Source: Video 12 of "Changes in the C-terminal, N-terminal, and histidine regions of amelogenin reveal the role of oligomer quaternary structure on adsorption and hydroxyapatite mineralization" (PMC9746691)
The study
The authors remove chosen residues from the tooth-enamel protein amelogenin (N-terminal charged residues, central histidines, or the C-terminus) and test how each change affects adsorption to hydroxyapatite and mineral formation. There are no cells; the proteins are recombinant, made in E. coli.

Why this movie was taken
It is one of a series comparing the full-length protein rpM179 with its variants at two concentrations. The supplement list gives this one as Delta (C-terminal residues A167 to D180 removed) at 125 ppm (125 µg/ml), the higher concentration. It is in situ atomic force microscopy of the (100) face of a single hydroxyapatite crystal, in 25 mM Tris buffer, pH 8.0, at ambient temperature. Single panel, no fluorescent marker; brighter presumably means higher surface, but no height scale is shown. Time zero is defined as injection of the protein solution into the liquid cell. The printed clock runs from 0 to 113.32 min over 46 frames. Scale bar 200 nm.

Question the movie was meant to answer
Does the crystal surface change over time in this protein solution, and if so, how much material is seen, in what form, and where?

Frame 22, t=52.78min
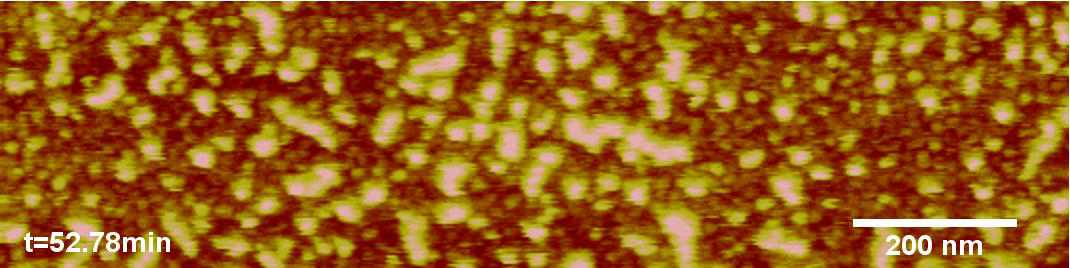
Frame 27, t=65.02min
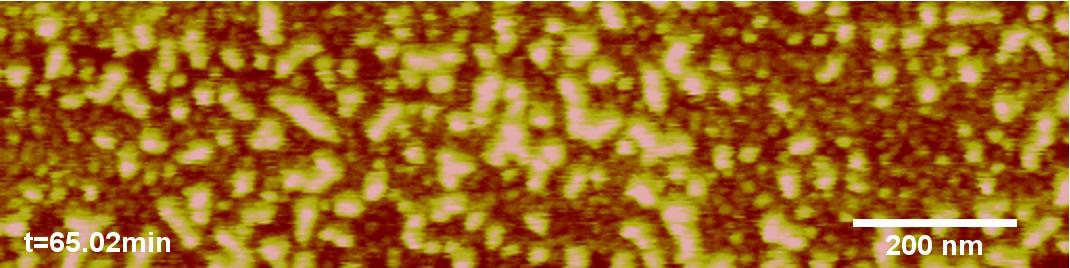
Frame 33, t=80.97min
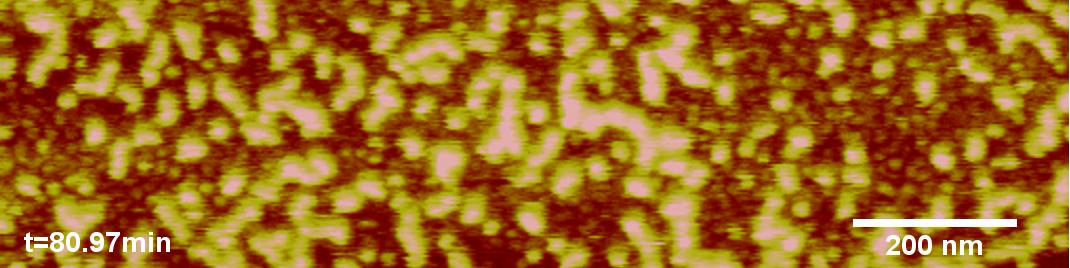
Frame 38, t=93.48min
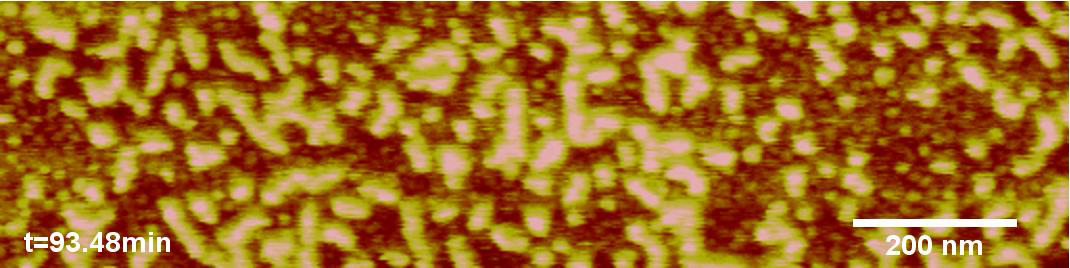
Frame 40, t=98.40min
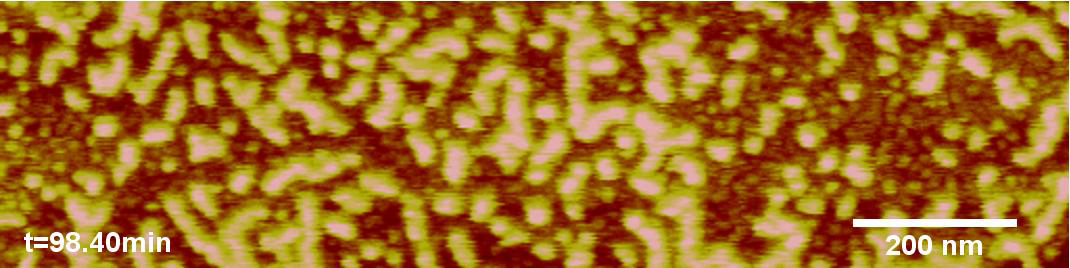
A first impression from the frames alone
The same joints open and re-close over nearly an hour while the pieces stay in place. Frames show the chain joined at 52.78 min, broken at 57.53-65.02 min, joined from 67.65 min, narrowed again at 90.72-98.40 min and smooth from 103.45 min. The corner thins separately around 70 and 83 min. Recurrence at fixed sites argues for weak reversible bonds between firmly anchored blocks. Inference: such bonds could let an assembly correct itself. Repeated tip loading at weak spots is the main alternative.

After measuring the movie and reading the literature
One protein-strand joint closes, re-opens and closes again
In a layer of shortened enamel protein on a mineral crystal, one of two junctions examined closed, re-opened at the same place for three scans and closed again, but the movie cannot say whether a bond broke, a small piece came and went, the strands shifted, or the scanning tip did it.

What this movie cannot test comes first: force and scan rate were not varied, no unscanned area is shown and heights are not calibrated. The cause of the event below is therefore untested.

On hydroxyapatite, amelogenin without its C-terminus forms a carpet and then a second layer of bright particles that link into short worm-like strands. The first reader saw joints in one L-shaped strand open and re-close while the pieces stay put, and suggested weak reversible bonds.

One of the two joints does this, once. I registered the strand frame by frame and measured the saddle between its blocks. With 1 as block height, it stood at 0.27-0.46 in frames 23-27, 0.74-0.98 in frames 28-36, 0.31-0.45 in frames 38-40 and 0.88-0.98 from frame 41. The gap sat at the same place, about 12 nm wide, and varied three to four times more than two within-block sites. Frame 22, called joined, was only partly so. The corner never clearly opened.

The pieces stay only roughly in place. Block separation falls as the joint closes (p about 0.02), mainly in the first closure, by about 8 nm; the second closure shows almost no shift. Either an oligomer-sized piece fills and leaves the gap, or blocks move slightly. The layer keeps growing (Fig. 3B) and the gap matches the oligomer size of other variants. A bond that breaks and heals, or the tip, would look similar. Site orientation and frame parity give no sign of the tip but do not exclude it.

Is it general? I cannot say so. A ridge search that recovers the known joint gives 10 strict candidates in Delta and 55 in H2. I inspected ten, and by eye about two look like a joint re-opening; the others are particles moving, ends regrowing or unclear. Recently closed sites re-open more than sites without an earlier gap in Delta and H2 at loose cut-offs, but the intervals overlap at strict ones, and H8 goes the other way. An earlier overlap test found no recurrence, but it failed on the known joint. SEKR forms no strands.

In the passages I read and in Figs 2, 3 and S3, the paper reports growth and aggregation but no re-opening; Fig. S3F happens to show an open frame. The nearest opened paper reports septin filaments annealing, and a C-terminal truncation dissociating under AFM scanning. What is left as new is one re-opening of one amelogenin joint: a modest case of a known kind.

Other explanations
1. Reversible bond between the same anchored blocks (first reader), about 0.20. For: same place both times, and in Delta sites with an earlier gap re-opened more within 2-5 frames of closing than sites without (4.2%, CI 3.0-5.5, against 1.1%, CI 0.6-1.8, per frame). Against: at strict cut-offs the intervals overlap (1.8%, 0.9-2.7, against 0.7%, 0.3-1.1); in H2 they are 4.1% (3.4-4.8) against 2.1% (1.2-3.2), and at strict cut-offs 1.7% (1.3-2.2) against 0.9% (0.4-1.6), again overlapping; in H8 the order is reversed (1.4% against 3.2%, few ridges). Block separation also changes. No bond can be resolved.
2. Tip-driven breaking or displacement, about 0.20. For: same area scanned throughout, no unscanned control shown. Against, weakly: open runs span odd and even frames; re-opening sites have the same orientation to the fast axis as all gap-closing sites (0.59-0.60 against 0.62); setpoint tuned to minimise force. Force was not varied, so not excluded.
3. Imaging or display artefact, about 0.10. For: frame 37 is darker overall (86.9 against about 97) with an intermediate saddle; a blunt tip can fuse a 12 nm gap. Against: frames 38-40 have normal brightness and the gap is clear.

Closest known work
Nearest opened: PMC7545167 (septin HS-AFM; passages). Same: surface-bound protein blocks anneal end to end, and Cdc11-deltaCTE filaments 'often dissociated during HS-AFM scanning', so joint making and breaking under AFM with a C-terminal truncation is known. Differs: septin rods that diffuse on another substrate. Left as new: only one re-opening of one fixed joint in an amelogenin second layer.
PMC9746691 (source, opened in passages): same movie, no re-opening reported in what I read.
PMC12383235 (amyloid-beta, opened in passages): in situ AFM of oligomers extending to curvilinear protofibrils; no re-opening joints in the passages returned.
PMC12103577 (supramolecular polymers, opened in passages): exchange dynamics from ensemble hydrogen-deuterium exchange.
PMC12123461 (peptide array desorption, HS-AFM): search result only, not opened.
Tao et al. 2019, cited by the paper for rpM179, did not appear in my searches.

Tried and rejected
Corner as a second re-opening joint: rejected. Neighbouring dot as exchanging bridge: weak. Early-gap/late-gap overlap test: 0 pixels with both in Delta (0.4 expected), H2 (4.0 expected) and H8 (0 expected), which goes against recurrence at fixed sites; but its 9x9 filter did not flag the known joint, so the null does not count. Perpendicular-ridge search recovers the known joint (open 20-27, closed 28-36, open 38-40, closed 41-46). Strict cut-offs cut Delta candidate sites from 41 to 10 and H2 from 152 to 55. Gap-closing site counts (Delta 85, H2 147 at strict cut-offs) are merged clusters, so they are not proper denominators for a fraction of joints (in H2 at loose cut-offs 152 re-opening sites exceed 129 gap-closing sites). SEKR hazards of 36-39% are not used, as there was no gap closing. The random-location model the first reader asked for was not properly run for all joints.

